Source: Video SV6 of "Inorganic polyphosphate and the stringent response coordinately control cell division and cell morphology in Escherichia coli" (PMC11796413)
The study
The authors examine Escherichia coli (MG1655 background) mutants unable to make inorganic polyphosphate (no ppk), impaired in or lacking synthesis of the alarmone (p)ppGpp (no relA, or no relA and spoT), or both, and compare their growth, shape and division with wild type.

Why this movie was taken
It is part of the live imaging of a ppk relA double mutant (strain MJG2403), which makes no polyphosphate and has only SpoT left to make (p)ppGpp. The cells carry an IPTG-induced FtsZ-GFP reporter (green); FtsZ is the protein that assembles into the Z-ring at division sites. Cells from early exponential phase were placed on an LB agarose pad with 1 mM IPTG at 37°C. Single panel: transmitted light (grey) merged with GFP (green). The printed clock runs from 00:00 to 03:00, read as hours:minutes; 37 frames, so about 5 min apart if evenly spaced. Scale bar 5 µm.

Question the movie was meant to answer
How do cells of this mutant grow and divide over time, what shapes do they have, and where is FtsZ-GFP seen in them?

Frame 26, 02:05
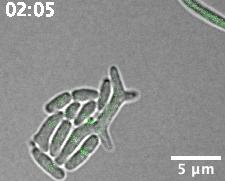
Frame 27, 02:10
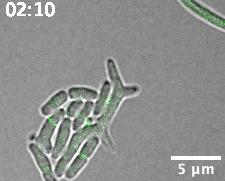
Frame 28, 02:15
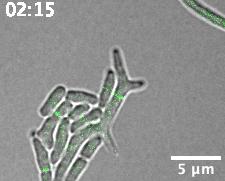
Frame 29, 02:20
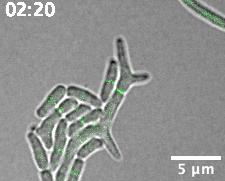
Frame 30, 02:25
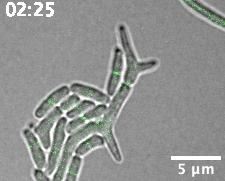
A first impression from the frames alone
FtsZ alternates between the star's junction and its ring sites, as if the branch point holds a limited pool. Seen: the junction patch is bright at 02:05-02:10. It disperses at 02:15, in the same interval that a band forms across the body. As that band fades (02:25-02:30), the junction haze returns. After the limb is cut free of the junction, its FtsZ goes from diffuse (02:55) to two bands (03:00). For over an hour the star makes at most one strong structure at a time in the visible part, while ordinary rods divide at about 4-5 µm; the exception is 02:30-02:40, when the curved limb's band and the junction haze coexist. Inference: the branch point may capture filaments and hold back rings in the connected arms, so a branched cell divides too rarely for its mass. Established: FtsZ exchanges rapidly between ring and cytoplasm, so compartments of one cell can compete. Alternatives are nucleoid segregation timing, or a Min pattern that changes when the geometry changes.

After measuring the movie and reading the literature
Branch-point FtsZ marks division sites, not a trap
In one star-shaped E. coli mutant cell the division protein FtsZ brightens at the branch point and at a ring elsewhere at different times, but two of its three later branch-point patches ended in a division there (a mini-cell, then a released arm; the third ran past the end of the movie) and bright structures do coexist, so the movie does not show that the branch point hoards a limited supply.

The decisive tests, with DNA, Min and raw FtsZ signals, cannot be run on this display-merged movie, and the one statistical test that could be run did not support competition.

The star cell really does show FtsZ at its branch point and at a body ring at different times. In small discs the junction signal falls from 29 to 11 between 01:50 and 02:15 as the body band rises from 8 to 20; the body then fades and the junction recovers to 27 by 02:40. The nearby filament only drifts downward, so this is not a global display change. But the twelve points are smooth: the correlation is -0.57, and three of twelve circular pairings, the true one included, are at least as negative as the true pairing. One exchange and one return in one cell do not test competition.

What the junction patches do matters more. The 02:05-02:10 patch has left the junction for the concave side wall, beside a small round body. Fig S7 shows matching frames with separate channels, and describes an FtsZ ring forming in the branch junction, moving to the side wall and releasing a mini-cell. The second patch sharpens into a band at the straight limb's base at 02:45, and the limb is separate by 02:50. So two of three junction patches ended in a division; the third, in the Y daughter, has no outcome before the movie ends. In SV7 one arm-base spot also precedes separation, by eye.

'One strong structure at a time' fails: a curved-limb band coexists with the brightening junction for three frames, and the Y daughter carries a junction patch plus an arm band at 02:50 and 03:00, though not at 02:45 or 02:55. The released limb's two rings, in about 10 µm, are near normal spacing, and come 25-30 min after its new pole formed, against about 20 min in one sister rod.

Against my reading: the first patch lingered about 30 min and gave only a mini-cell, the star divided rarely for its size, and the junction-plus-body sum is steadier than the junction alone, though in bleaching display data.

I favour sequential divisions at irregular sites (about 0.7), for this cell only; the cause is untested, with Min or nucleoid geometry plausible. A weak shared-pool effect is not excluded. Related work shows repositioning rings in filaments (PMC9233674) and shape-independent FtsZ dynamics (PMC6193997). The core event is already in the source paper.

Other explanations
1. Limited pool held by the junction (first reader). For: exchange at 02:10-02:25 and the steadier junction+body sum. Against: shift test about 0.25, strong structures coexist, the patch itself divides the cell. About 0.1; a weak shared-pool effect cannot be excluded.
2. Nucleoid or Min geometry decides which site is permissive. Compatible with, and possibly the cause of, the best explanation (about 0.5 as its cause); untested, since neither is labelled.
3. Display, focus or bleaching artefact. Against: junction and body change in opposite directions in the same frames while the filament only drifts. For: the star's lower arm blurs at about 02:05-02:15, which may deepen the junction minimum. About 0.1.
4. The 02:05-02:10 spot belongs to an adjacent rod's pole: possible from the merge alone; Fig S7's separate channels and legend assign it to the branched cell. About 0.15 (concerns that step only).

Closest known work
Nearest: PMC11796413 (source; passages, Figs 5, 7, S7 opened): same cell, same junction-to-side-wall step ending in a mini-cell. Left over: the measured junction/body exchange and the observation that the later junction patch ends with the limb separating there (one event).
PMC9233674 (passages opened): FtsZ rings in E. coli infection filaments are unstable, reposition, do not always end in division and are fewer per length than in rods; same kind of behaviour, unbranched cells.
PMC6193997 (passages opened): FtsZ assembly and exchange independent of imposed shape and membrane curvature; speaks against curvature capture, but division was blocked and the cells were drug-sculpted.
PMC4396457 (passages opened): review of nucleoid and Min control of ring placement; general support for rival 2.
PMC5061873 (abstract only): septation sites in FtsZ-deprived filaments become active once FtsZ accumulates; supply can limit division, different condition.
PMC5515816 (abstract only): branching in Xanthomonas minC mutants and, as it notes, in E. coli min or low-molecular-weight PBP mutants.
Studies of Min and FtsZ in Y-shaped E. coli that I recall were not found by my searches and are leads only.

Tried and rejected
Junction-body anticorrelation as evidence of competition (not distinguishable from two smooth, out-of-phase events). Constancy of total signal along the star (rises from 10465 to 19248, frames 23-32, but the path included a neighbour after frame 29 and the image is a bleaching display merge). Ring series in unconnected rods as a control (too short to use, so the needed negative control is missing). Alternation in SV7/SV8 branched cells (too crowded or saturated).

